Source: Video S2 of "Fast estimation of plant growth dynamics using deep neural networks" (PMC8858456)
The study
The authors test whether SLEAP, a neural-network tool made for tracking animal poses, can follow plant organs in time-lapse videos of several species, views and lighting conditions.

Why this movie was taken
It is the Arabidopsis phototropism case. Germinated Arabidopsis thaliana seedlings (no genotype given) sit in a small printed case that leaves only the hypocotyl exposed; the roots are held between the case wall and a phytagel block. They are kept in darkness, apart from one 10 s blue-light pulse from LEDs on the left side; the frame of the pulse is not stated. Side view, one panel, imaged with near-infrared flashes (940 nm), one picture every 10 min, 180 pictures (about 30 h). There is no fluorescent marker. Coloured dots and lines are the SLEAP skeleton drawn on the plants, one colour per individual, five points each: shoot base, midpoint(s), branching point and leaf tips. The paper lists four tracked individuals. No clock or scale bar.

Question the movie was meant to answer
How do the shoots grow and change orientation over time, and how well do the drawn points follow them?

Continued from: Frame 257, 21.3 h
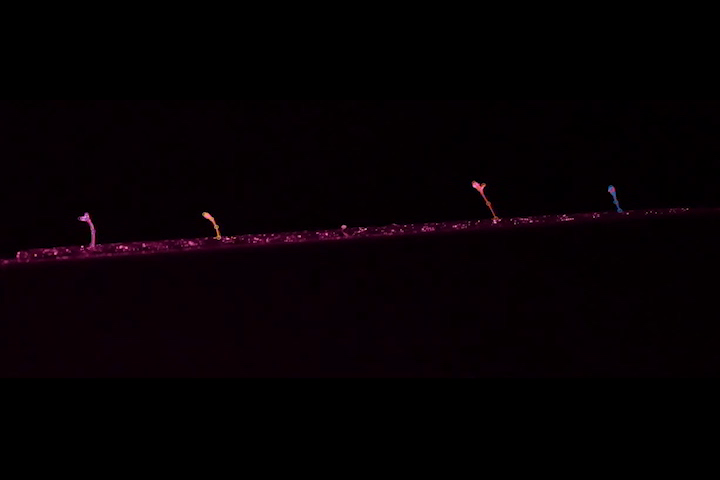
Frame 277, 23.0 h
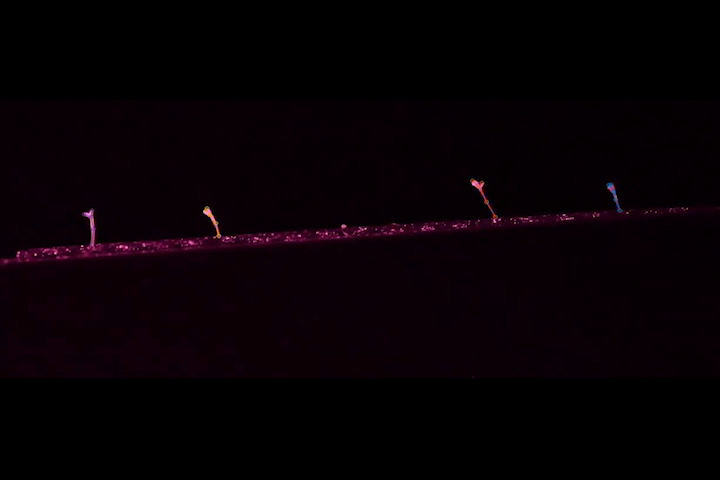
Righting continues but is no longer shared equally. The leftmost seedling, which bent and began recovering last, gradually loses its arch and has a nearly vertical stem by 23.0 h, so cells on its left flank have probably outgrown those on the right. The second rises by a further 5-10 degrees and its base-to-tip distance increases, so it is probably elongating as well as uncurling.

The fourth and fifth gain slight height but keep their left leans, about 30 and 20 degrees. The fourth's stem is nearly straight yet still tilted, which fits autostraightening evening out its curvature while gravitropic correction stalls. A tilt set near the base may also persist because older basal cells have largely stopped expanding, as is known in etiolated hypocotyls. The fifth was already leaning before the pulse, so its tilt is not all phototropic.

The pulse response is therefore reversing incompletely, at a different pace in each plant. The skeletons follow the recovery, with small jumps in some points.

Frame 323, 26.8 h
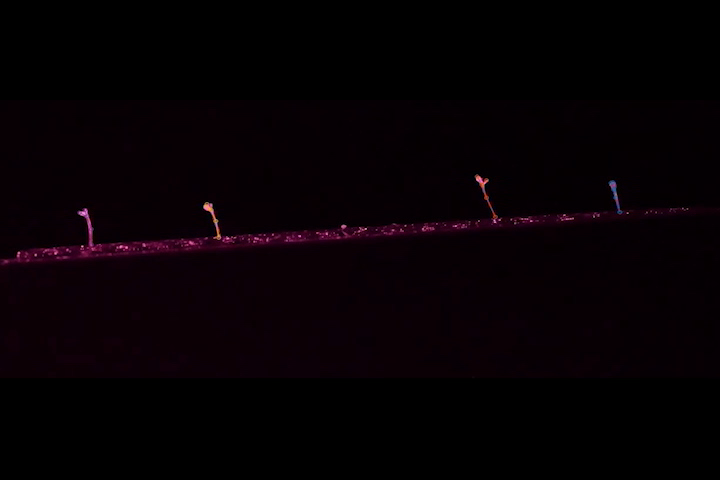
The pulse response is still being erased, now with nutation superimposed on it. The fourth seedling rises from roughly 32 to 22 degrees of lean, mostly between about 24.9 and 26.0 h, before tipping back slightly, and the fifth rises by several degrees. Their left flanks have probably resumed faster expansion, so the stall I proposed for the fourth at 23.0 h was a pause, not a permanently fixed tilt.

The second seedling holds its lean until about 24.9 h, rises by some 5-7 degrees by 25.6 h, then tips partway back by 26.8 h. Its head shows a clear cotyledon fork during the upright phase and a rounded club again afterwards. The fork appears and disappears within about twenty minutes each time, which suggests head rotation rather than lasting cotyledon opening. The leftmost leans left by about 7 degrees, partly recovers, then leans again. With no new light pulse, these unsynchronised reversals fit nutation or gravitropic overshoot better than phototropism.

Base-to-tip distance grows by more than a tenth in the second and modestly in the leftmost and fifth, so dark elongation probably continues; the fourth gains hardly any, although turning toward the camera could hide growth. The third remains a stub.

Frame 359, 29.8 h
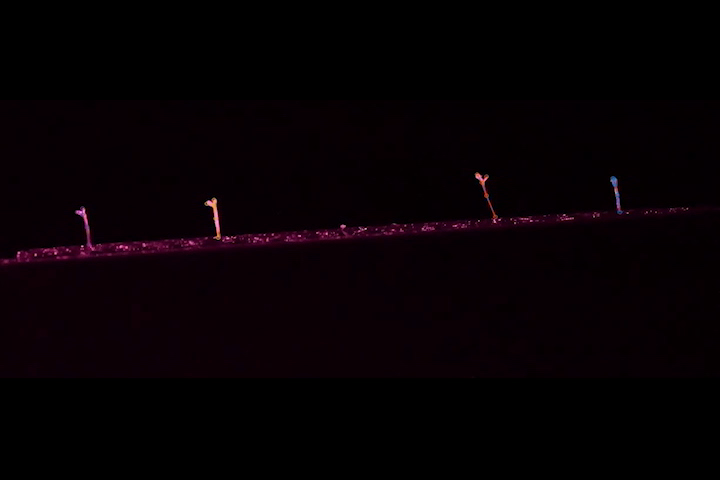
The seedlings end the recording still righting and swinging out of step, now almost 12 hours after the pulse. The second hypocotyl rises by roughly 7-10 degrees, first quickly around 27.3-27.8 h, then with a brief relapse before rising again after about 29.2 h to finish closer to upright. The fifth also straightens by a few degrees, mainly after 28.7 h. The left flank has probably outgrown the right in both. In contrast, the leftmost keeps its head left and its lower stem leans more as its arch flattens, and the fourth rises a little by about 28.2 h, then sinks back to end at about the same tilt of just over 20 degrees. All four gain 5-10% in base-to-tip distance, so elongation has not stopped.

Gravitropic correction with nutation fits these differences better than any remaining phototropic drive. The second plant's cotyledon fork reappears as it rises and then persists for about two hours, again suggesting head rotation, although slow cotyledon parting remains possible.

The third never elongates visibly. The skeletons follow the turns, though the second's midpoint sometimes sits at the stem's edge.

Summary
In darkness, these seedlings lengthen by cell expansion and steer by expanding one hypocotyl flank faster than the other. Elongation was slow for the first five hours or so and clear from about 7-10 h; by 29.8 h the four tracked shoots stood roughly two and a half to three and a half times their starting exposed length, though some stem may have emerged from the case. The third plant stayed a stub, its head only turning toward upright in the first hours.

Before the pulse, the shoots leaned left one after another (2-7 h) and then swung out of step until 18 h, probably through nutation with gravitropic correction. The blue pulse lit the scene at 18.1 h. The second and fourth plants were bending toward the LEDs by about 18.6 h, the leftmost ten to twenty minutes later, and all four by 19.3 h. From other work, phot1 signalling probably shifted auxin to the shaded flank. Leans peaked around 19.5-20.6 h and then partly reversed by 21.3-23.0 h, as expected if gravity sensing and autostraightening took over once the light signal faded. Later swings were again unsynchronised, superimposed on slow righting to 29.8 h.

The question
The movie answers this partly. Orientation is clear: wandering beforehand (3.0-18.0 h), nearly unchanged posture just after the pulse (18.3 h), shared leftward bending (19.3 h), then incomplete, uneven righting (21.3-29.8 h). Growth is clear in direction (compare 0.0, 16.5 and 29.8 h), but without a scale bar it gives only relative lengths, and turns toward the camera are hidden.

The points follow four plants through fast reversals and the pulse response. Weaknesses are the fifth plant's tip point floating beyond its head (7.0 h), small jumps in cotyledon tips (16.5-16.6 h) and the second plant's midpoint (29.8 h). No points are visible before about 4.5 h and they strengthen only gradually, as in the same paper's Arabidopsis gravitropism movie, so this is probably a fade-in and early accuracy cannot be judged. Nothing here measures error.

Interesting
1. Leftward leaning became common before the pulse (7.0 h), and the fifth plant then returned near upright at about 9.5, 13 and 16.8 h, a fairly regular cycle of nearly four hours. Nutation explains the cycle; the shared leftward start could be swings that happened to align, case geometry or stray light. I am confident of the leaning, moderately of the rhythm (one plant, three returns), but not of the cause. Test with no-pulse controls, rotated cases, and phot1 phot2 or starchless pgm mutants.

2. Bending speed did not follow distance from the LEDs: the nearest plant started within ten to twenty minutes of the others but bent about half as fast, peaked later and recovered later (19.3-23.0 h). Its slight right tilt, cotyledon orientation or developmental stage may have slowed it; cotyledon position is known to influence tropic bending in etiolated hypocotyls [PMC6105228]. Confidence is moderate, with only four plants. Test with many age-matched seedlings sorted by head orientation, and an auxin reporter such as DII-VENUS.

3. Some heads look forked without an obvious closed hook, the fourth from 0.0 h. This could mean prior light partly de-etiolated them, which might also explain the slow elongation; head rotation could mimic opening, and the second plant's fork comes and goes within about twenty minutes (25-27 h). Confidence is low. Test by varying light before darkness and imaging from two sides.

